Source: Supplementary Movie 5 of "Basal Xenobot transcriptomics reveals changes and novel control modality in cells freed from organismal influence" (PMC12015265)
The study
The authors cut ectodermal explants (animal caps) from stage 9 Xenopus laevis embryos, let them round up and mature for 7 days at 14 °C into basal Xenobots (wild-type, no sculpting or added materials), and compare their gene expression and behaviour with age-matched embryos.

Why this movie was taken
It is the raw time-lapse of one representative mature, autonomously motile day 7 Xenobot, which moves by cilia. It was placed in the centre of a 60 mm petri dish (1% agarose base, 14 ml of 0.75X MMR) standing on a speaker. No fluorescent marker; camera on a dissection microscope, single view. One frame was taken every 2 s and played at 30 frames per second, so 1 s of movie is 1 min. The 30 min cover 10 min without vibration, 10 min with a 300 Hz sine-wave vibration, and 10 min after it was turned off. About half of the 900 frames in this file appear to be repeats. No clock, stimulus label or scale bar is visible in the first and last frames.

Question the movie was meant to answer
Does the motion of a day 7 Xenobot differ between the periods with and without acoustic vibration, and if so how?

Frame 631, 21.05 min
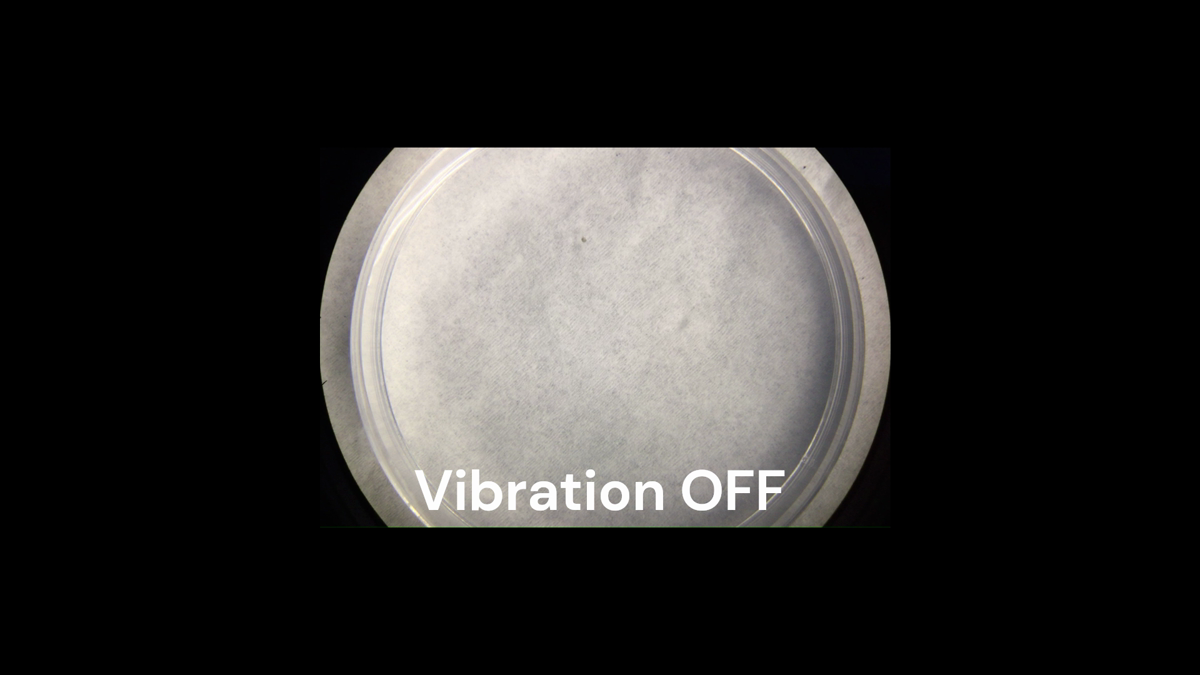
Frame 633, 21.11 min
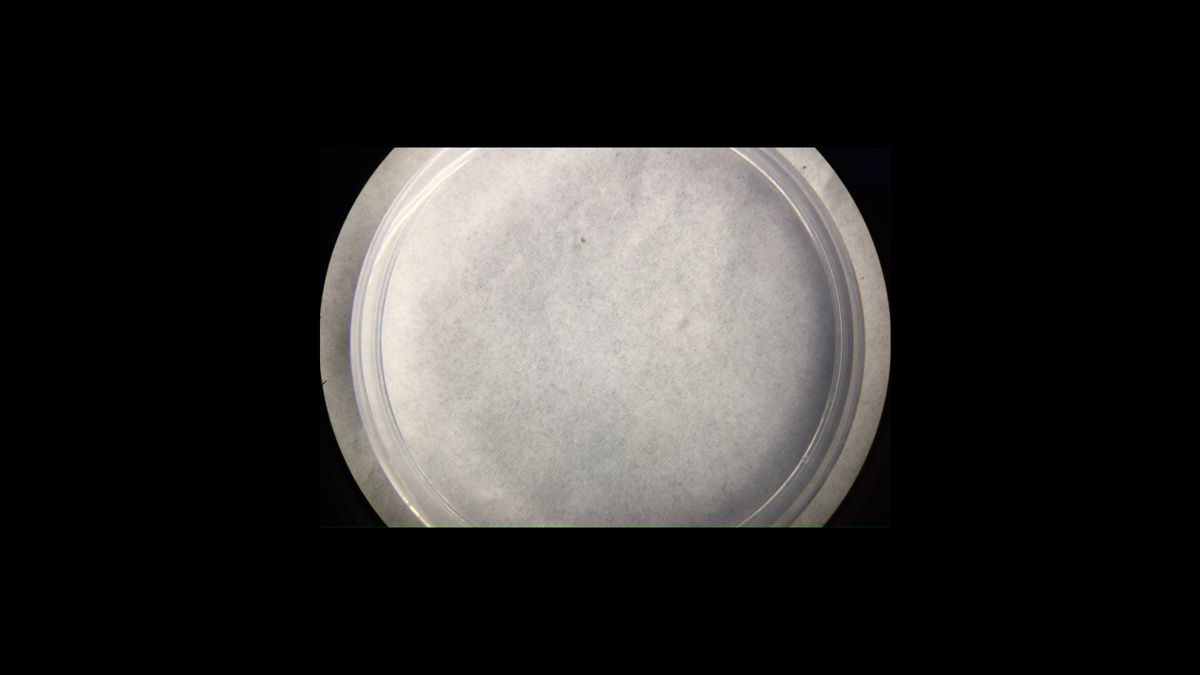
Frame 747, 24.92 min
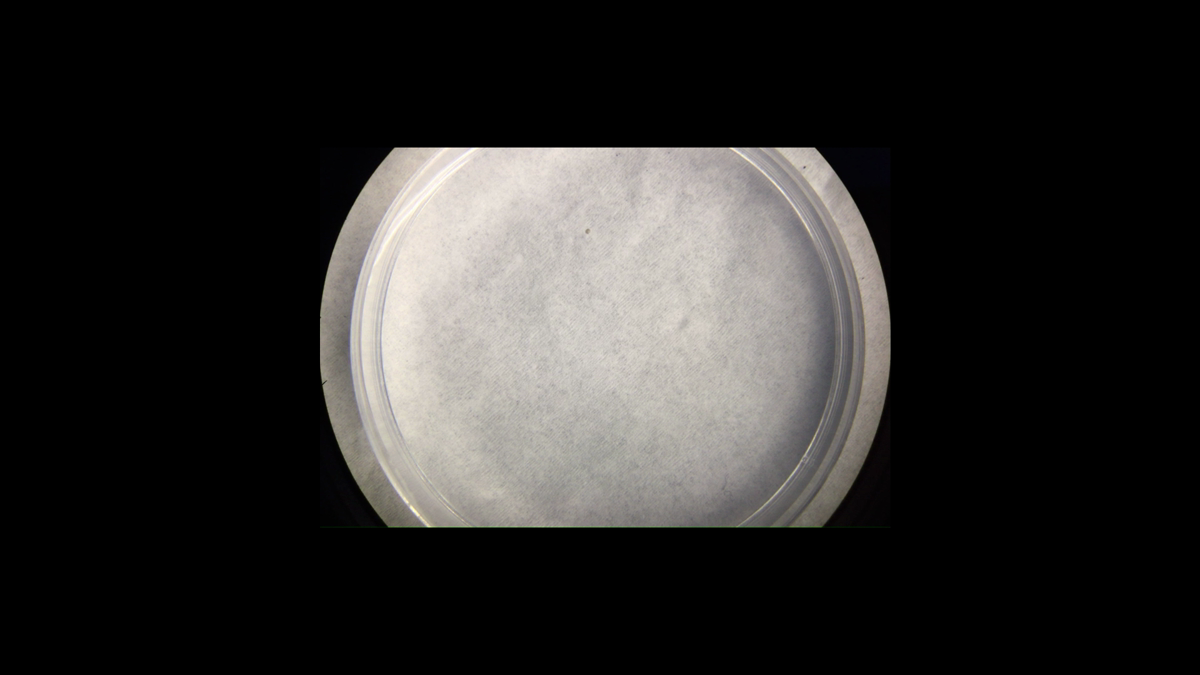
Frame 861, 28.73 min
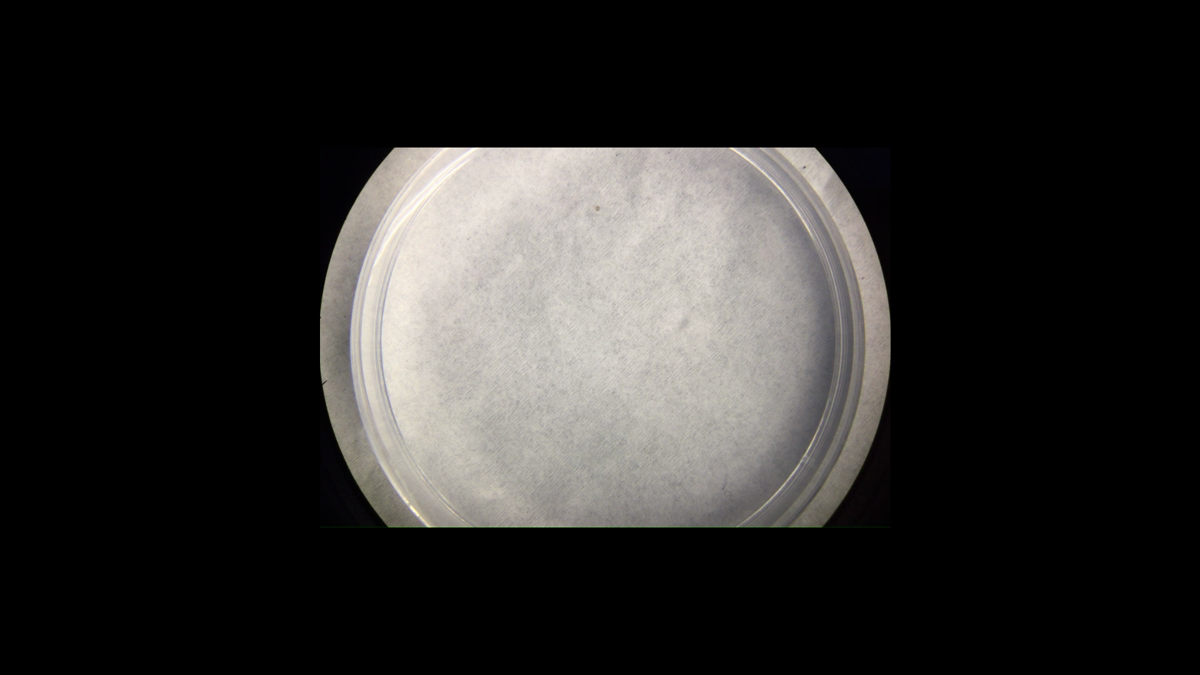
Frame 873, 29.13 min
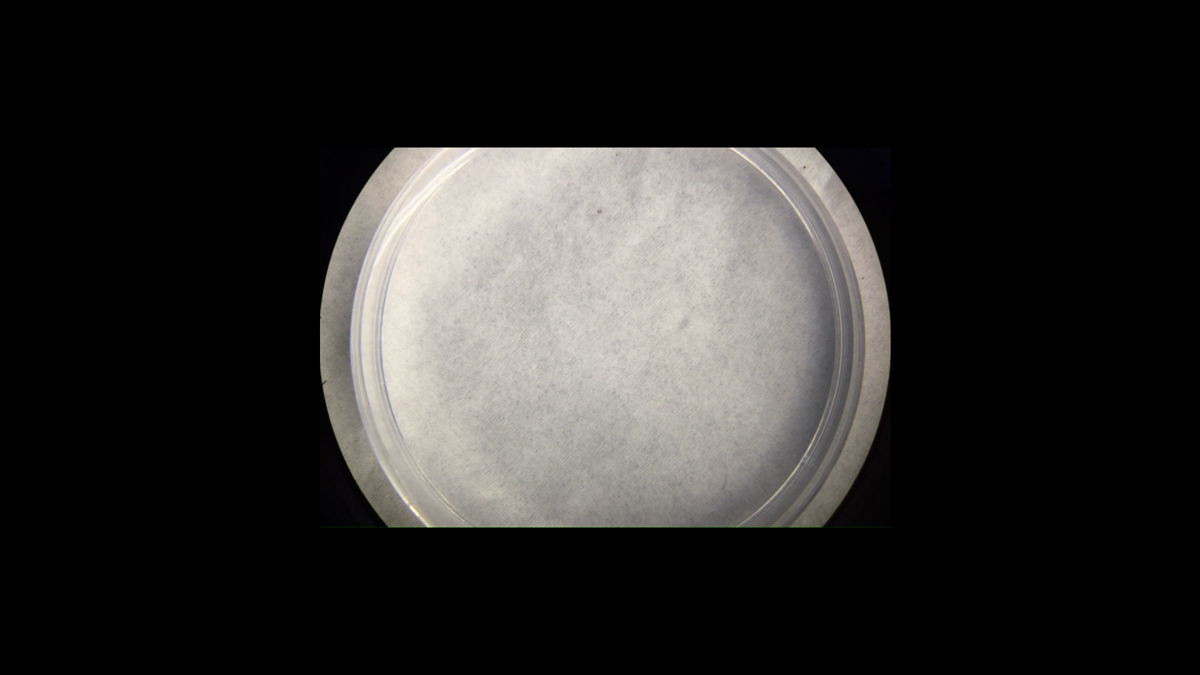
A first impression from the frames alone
Loop time stays long for about six minutes after the sound, then returns to normal in a single step. By the notes, slow phases after the sound fall near 21.2, 24.0, 27.0 and 29.1 min, giving loop times of about 2.8, 2.9 and 2.0-2.1 min, against about 2.1 before. Extra speed vanished in seconds, but slower turning lasted two whole loops and did not shorten progressively. Streaming in medium about 5 mm deep should end well within a minute. Lifting off the floor is also a poor explanation, since a dense body this size should settle in seconds. A step rather than a decay suits a switch between two stable tilts or beat patterns better than slowly clearing calcium. It could be a short after-effect of stimulation held by aneural tissue, but three loops in one body cannot exclude spontaneous variation.

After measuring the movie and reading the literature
One Xenobot's loops stay slow after sound ends
After a 10-minute vibration ended, one filmed Xenobot lost most of its extra speed within about half a minute but made two slow, wide loops over six to seven minutes before its usual loop time returned; with one animal and no unstimulated 30-minute record, the vibration cannot be shown to be the cause of the delay.

What is missing comes first. Whether vibration caused the delay needs unstimulated 30-minute records or the other six day 7 tracks, and neither was released. Everything below concerns one body and one sound-off.

A mature Xenobot is a ball of frog skin driven by cilia, without nerves. At rest this one swims in small regular loops. The first reader claimed that after vibration the loops stayed slow for about six minutes, then became normal in one step.

The slow loops are real. Before the sound every full turn took 2.0-2.4 min, across 4.8 turns. After sound-off, turns took 3.3-3.5 min, then about 2.9-3.1, then 2.0: two slow turns, then 1.5 at the usual rate. The authors' own track of the same animal gives the same sequence, so tracking error is excluded. The reader's slow-phase clock gives 2.73, 3.07 and 2.07 min, which understates the first loop.

Two points of the claim are weaker. A single step is not established: linear or exponential recovery from sound-off fits badly, but a ramp of 2.7 min fits at least as well as a step at 26.9 min, and loop diameter shrank loop by loop. Nor is a switch of tilt supported. Body darkness, corrected for background and heading, rose mainly during the sound and stayed high after loop time recovered (4.27 before, 5.34 slow, 5.07 late). Darkness is an imperfect proxy, so tilt is not excluded.

The best reading is a two-stage recovery: forward speed mostly falls back at once, while turning recovers partly at once and fully six to seven minutes later. I put 55 percent on this being a consequence of the vibration. Lingering flow is unlikely in about 5 mm of medium. Ordinary wandering of loop size is the main rival: in PMC13185861 some unstimulated bots change circling radius within 30 min. Dish position also differs by more than 100 px before and after. The embryo control's speed is not flat across the sound, so it is not a clean null.

The paper says day 7 Xenobots return to rotation 'similar to pre-stimulus levels'. Fig. 4G draws the larger first loops without times or comment; Fig. 4H tests only peak velocity before against during. The supplementary figures hold no motion data. I found no paper timing this recovery. What is left as new is a timing in one animal that qualifies the paper's wording; it is not evidence of memory or of two stable states.

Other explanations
1. Spontaneous variation of loop time and radius: about 35 percent. FOR: among unstimulated bots in PMC13185861 some circlers change radius within 30 min, and repeats without drug changed trajectory complexity up or down equally often. AGAINST: steady 2.0-2.4 min loops beforehand, and the timing.
2. Switch between two stable tilts or beat patterns (the first reader's reading; a form of change that could sit inside either account): about 15 percent. FOR: a late step fits far better than linear or exponential recovery from sound-off. AGAINST: a 2.7 min ramp fits at least as well; loop diameter shrinks loop by loop. The tilt proxy, now run, does not support it: heading-adjusted body absorption was 4.27 before, 5.34 in the slow loops and 5.07 after recovery (residual SD 0.2-0.3), so darkness rose mainly during the sound and did not switch back with loop time. It dips at 26-27 min (4.78) and rises again to 5.15. Darkness may also depend on dish position or lighting, so this does not exclude a tilt change. Body axis is unreadable at this size.
3. Leftover streaming, heating, or another patch of dish: about 10 percent. Viscous decay in about 5 mm of medium takes tens of seconds (established physics). Normal loop time returned 20-30 px from the slow loops, but every post-sound loop is over 100 px from the pre-sound ones, so place is not fully excluded.
4. Tracking, splice or frame-repeat artefact: under 2 percent.

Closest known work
Nearest: PMC12015265 (source, opened): same body; reports straightening, higher peak speed and return to rotation. New here: only the timing of that return, namely two slow loops over 6-7 min and turning lagging speed, in one body.
PMC13185861 (opened): frog biobots and neurobots over 30 min; some circlers change radius without vibration. No acoustic stimulus in the passages read. The main reason not to claim cause.
PMC10811512 (opened): Anthrobots, quoting 95 percent persistence of circular motion per period in Xenobots and rare circular-linear change; no loop time or after-effects in the passages read.
PMC5532211 (opened): a 50 ms air puff raises airway ciliary beat frequency through ATP and calcium, maximal at 15 s; cilia can outlast a stimulus, but different tissue, and no steering.
No paper found timing turning recovery in a Xenobot after vibration (searches 24, 25, 26, 31, 32, 33, 38, 39; open PMC only).

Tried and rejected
Full path simulation stuck in poor minima (absurd rates), unused. First caption detector looked at the black border, redone. Local-circle radius dominated by within-loop modulation. Body-axis tilt unresolvable. Absorption test first failed for memory; rerun in a check, it gave no switch back with loop time, so the earlier raw-darkness lead is withdrawn. Embryo track (Movie 4, n = 1) speeds up from about 10 to 23 px/min mid-stimulus, begins slowing before sound-off, and falls from 12 to 8 afterwards: not a clean null, though the paper reports non-significance for n = 5, and not read as an after-effect either.

